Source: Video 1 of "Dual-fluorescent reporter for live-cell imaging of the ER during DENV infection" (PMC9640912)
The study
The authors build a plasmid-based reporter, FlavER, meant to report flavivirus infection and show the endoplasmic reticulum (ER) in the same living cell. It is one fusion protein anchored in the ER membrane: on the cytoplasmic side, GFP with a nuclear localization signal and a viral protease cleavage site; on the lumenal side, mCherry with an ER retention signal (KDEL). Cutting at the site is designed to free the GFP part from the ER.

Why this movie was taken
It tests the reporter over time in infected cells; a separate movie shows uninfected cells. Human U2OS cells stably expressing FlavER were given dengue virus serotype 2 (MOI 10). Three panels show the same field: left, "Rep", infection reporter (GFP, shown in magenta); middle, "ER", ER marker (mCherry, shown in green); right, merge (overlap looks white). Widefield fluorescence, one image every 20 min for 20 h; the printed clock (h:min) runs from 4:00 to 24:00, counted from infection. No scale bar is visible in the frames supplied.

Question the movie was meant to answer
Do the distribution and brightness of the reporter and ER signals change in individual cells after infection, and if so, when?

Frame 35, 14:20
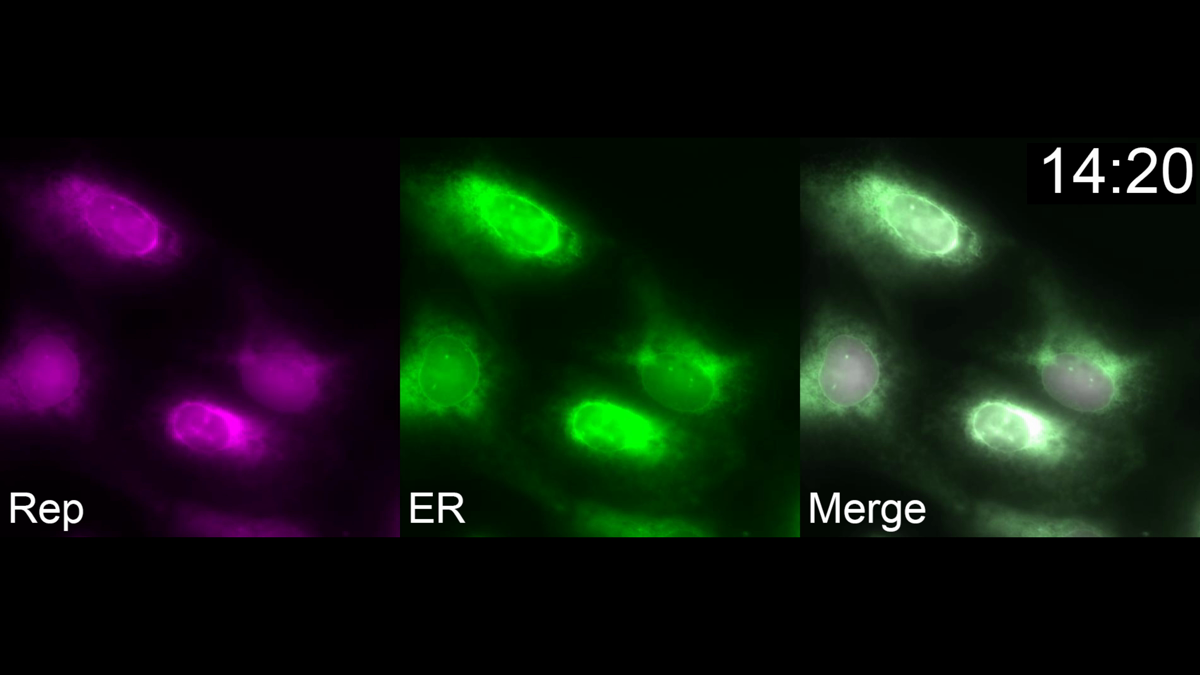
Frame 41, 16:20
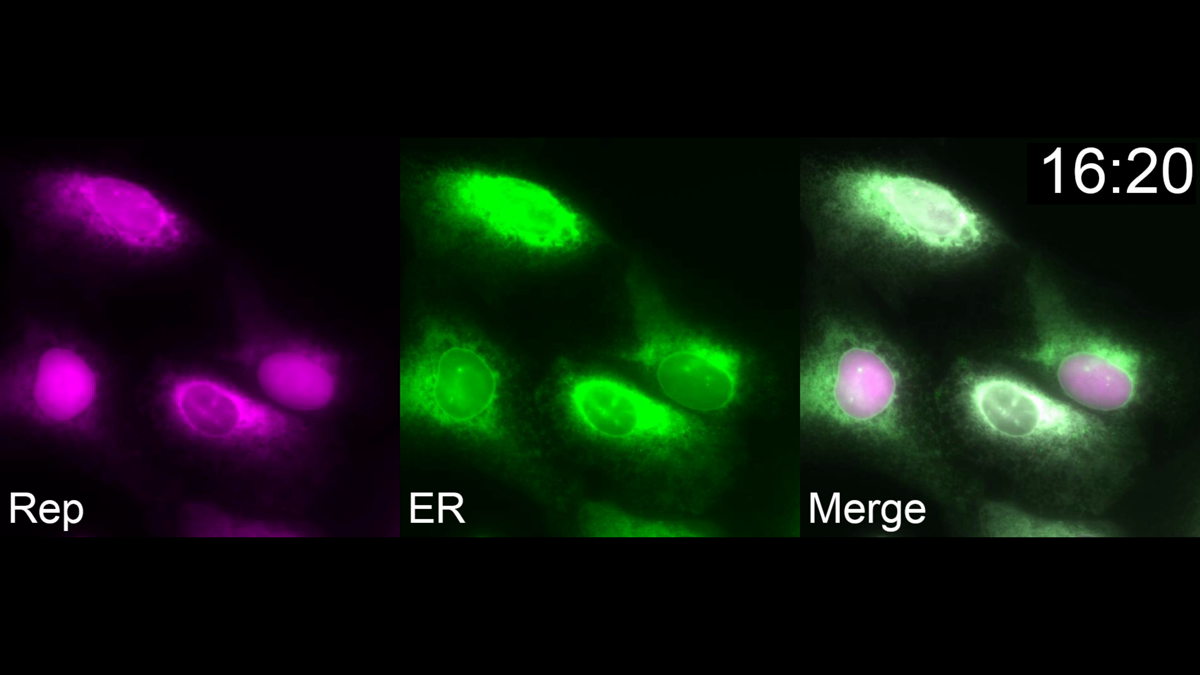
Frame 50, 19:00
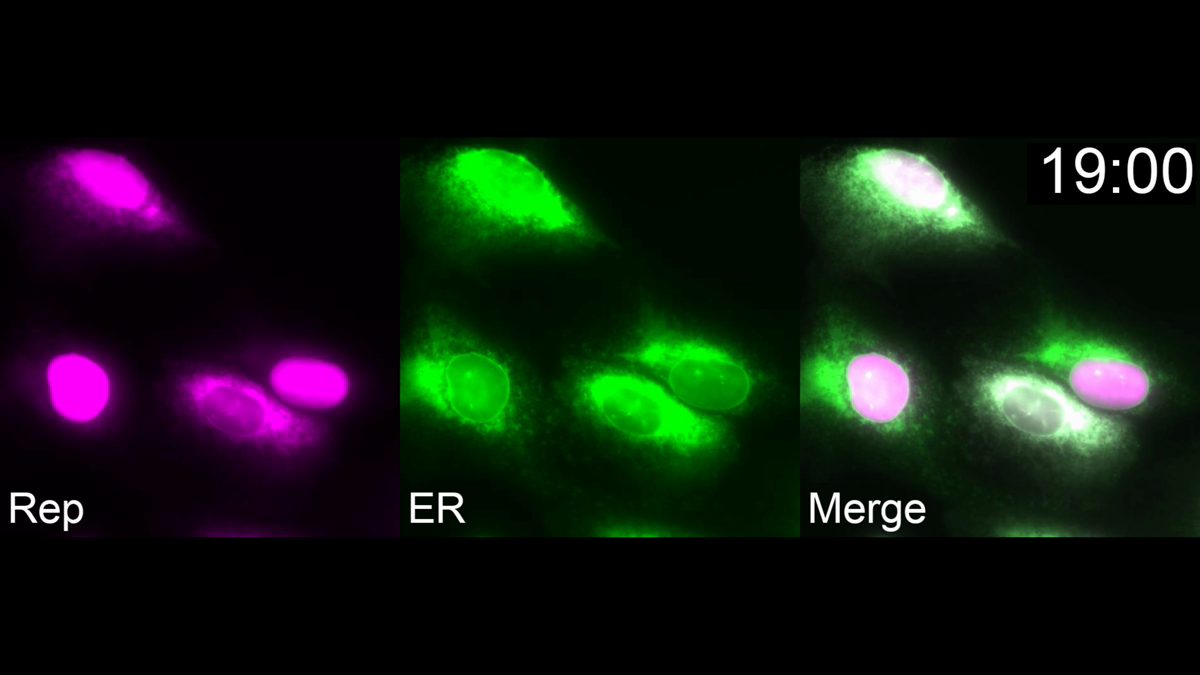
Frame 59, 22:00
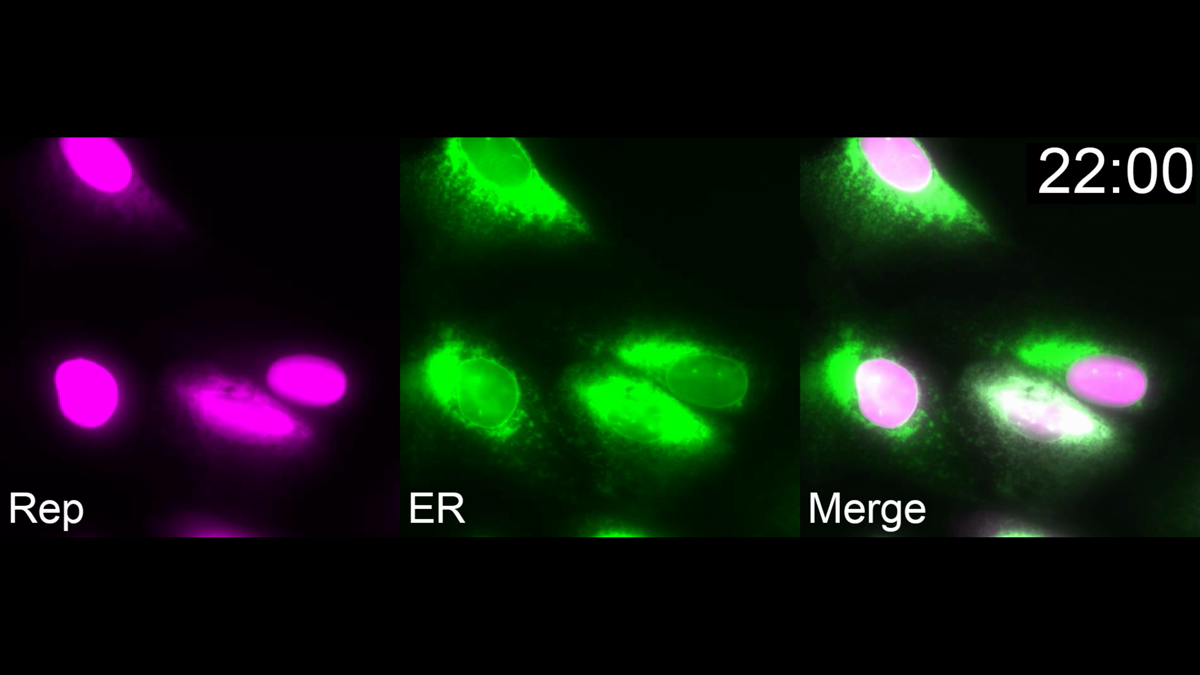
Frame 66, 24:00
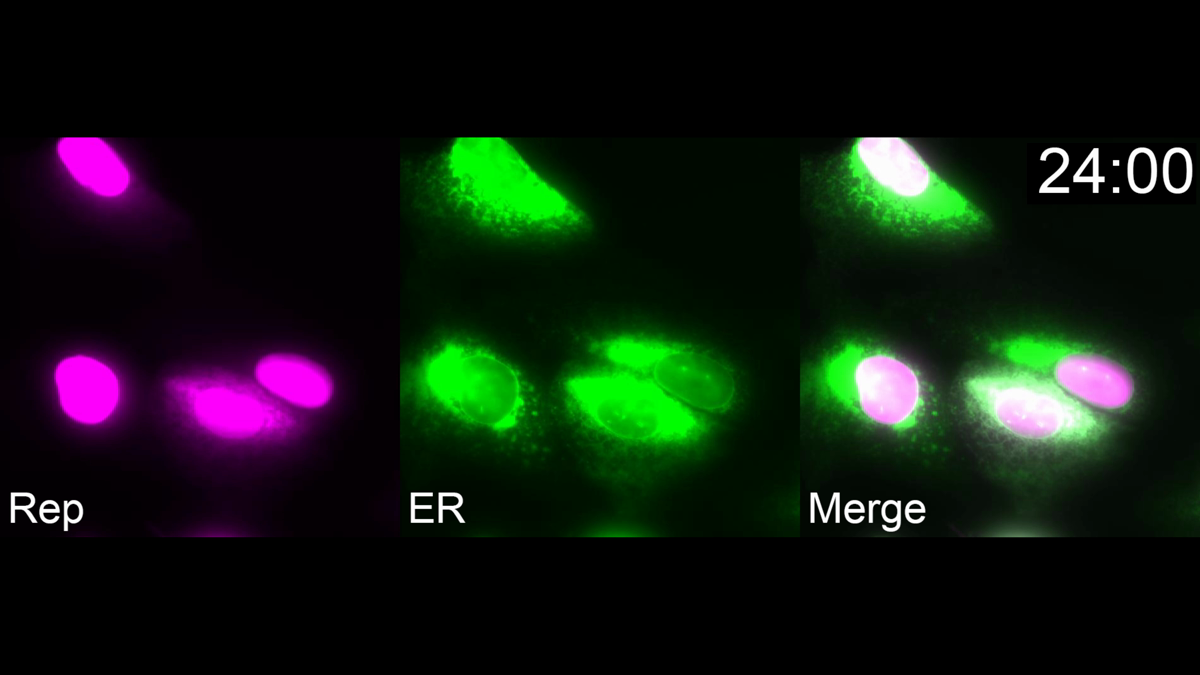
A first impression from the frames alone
ER texture turns granular hours after FlavER cleavage begins, in roughly the same cell order. Frames: the left cell's fine ER network gives way to separate mCherry spots with little or no GFP. The uppermost cell's ER edge is still a fine mesh at 19:00 to 20:20 and is coarse and clumped by 21:40 to 24:00, and specks appear beside the central cell's ER mass. The lower cell, which cleaves last, still has a mesh at 24:00. Inference: a second ER step, several hours after protease activity becomes visible, may follow an infection clock in each cell. Fragmentation, vesiculation, ER stress and viral membrane remodelling are all candidates. Four cells and widefield blur make the order suggestive only.

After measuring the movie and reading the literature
ER beads up late in some infected cells
Late in the movie the outer ER of one dengue-infected cell clearly breaks into bright beads and two others show weaker changes, but the fourth, among the first to show viral protease activity, shows none, so the beading does not follow the order of protease activity.

What cannot be shown comes first. There is no viral or lysosomal stain, no second infected movie and no control of matching sharpness, so the cause of the beads is untested. The test the claim most needs, beading that follows protease activity cell by cell, could be run and came out against it.

The beading is real in one of four cells. In the left cell a fine peripheral mesh becomes separate bright mCherry dots. Skewness rises from near 0 to 1.40 and strong spots from 6.7 to 16-20 per 10,000 pixels. This holds at matched brightness, away from neighbours and after added blur. The uppermost cell changes later and more weakly, only in its brighter zones. The lower cell is ambiguous: its spot score rises in the ring but not in its right/lower half. The central cell loses texture and spots. No cell shows a wider texture scale, so 'coarser' is not confirmed.

The start time is confounded. All four cells lose fine texture at 13-15.4 h and regain some at 16 h, most simply a focus dip; the stated 16:20 onset is when the field sharpens.

The order fails. Relocation passes 1.25 times baseline at 12.7 h (left, central), 15.7 h (uppermost) and 18.7 h (lower). Strong spots stay above baseline from 17.3 h (left), 20.3 h (uppermost) and 15.0 h (lower), and never in the central cell. Two of four fit a lag; two contradict it.

Missing GFP on the dots is expected, since the reporter leaves the ER in four of four cells. It does not identify them.

The uninfected cell measured has almost no strong spots after 10 h, but its movie is too soft for that to weigh much.

The source paper reports brighter perinuclear ER, not texture. Its Fig. 7B shows these cells, beads included, without comment. The nearest paper opened, PMC10754076, shows ER clusters from about 16 h in living Zika-infected cells, converging on the nucleus. That favours known viral ER clustering (about 45%), but inward movement was not seen in the clearest cell. Focus/display effects and lysosomal mCherry remain serious rivals.

The finding is therefore an ordinary or unexplained late ER change in one clear and one weaker cell. A second ER step on an infection clock is not supported.

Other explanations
1. Focus and display effects, about 25% as the whole cause and likely a contributor. For: common texture dip and recovery at 13-16 h; ER-panel clipping rises from 0.6% to 3.3%; uppermost cell's rise is absent in its dim band. Against: in the left cell it survives brightness matching, neighbour exclusion and added blur (skew 1.24 against 0.42 in the central cell), and other cells do not follow.
2. Lysosomal delivery of lumenal mCherry (ER-phagy or ordinary turnover), about 18%. For: isolated mCherry-only spots, no inward convergence in the left cell. Against: missing GFP is uninformative after cleavage; no lysosome marker.
3. Stress- or death-related ER vesiculation, about 9%. For: late and peripheral. Against: nuclei look intact and cells stay attached to 24:00.
4. Beads of an unseen dim cell between the left and lower cells, about 3%. Against: the left cell's rise persists away from neighbouring nuclei; an unlabelled-looking cell without a tracked nucleus is not excluded.

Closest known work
PMC10754076 (opened), nearest: live super-resolution of Zika-infected HeLa cells; ER clusters arise at many sites from about 16 h, grow, merge, move to the nucleus; viral proteins stained in clusters; DENV said to end similarly. Same: late ER clusters in living infected cells. Differs: Zika time-lapse, ER-membrane marker, no protease reporter. Left as new: only a DENV example with cleavage timed in the same cells, and there the order fails.
PMC7708840 (opened): fixed super-resolution, Zika central ER tubular matrices; no time-lapse.
PMC3366941 (opened): fixed cells, DENV-2 enlarged and rearranged ER by 12 h; no per-cell order.
PMC7600424 (opened by keyword): enterovirus predecessor reporter; the returned passages gave no matching ER result.
PMC8486381 (listing only): ER puncta sent to lysosomes, a lead for rival 2.

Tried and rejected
First masks included panel borders and lettering (skew near -6 in the left cell); corrected in a check. Weak-spot density and texture contrast rejected: sharp early mesh scores as high as late beads. Autocorrelation width showed no coarsening. Nuclear sharpness was unreliable as a focus index because overlying ER brightens. Skew onset is unusable: it passes baseline before relocation in the uppermost and lower cells (13.3 and 10.3 h), and whole-field skew rises in the uninfected movie too (0.24 to 0.73), though not clearly in its main cell's cytoplasm (-0.14 to 0.11). I had put the lower cell's rise down to the neighbouring strip; excluding pixels near neighbours did not remove it, so I withdraw that and call it ambiguous. Inward convergence of beads failed in the left cell.

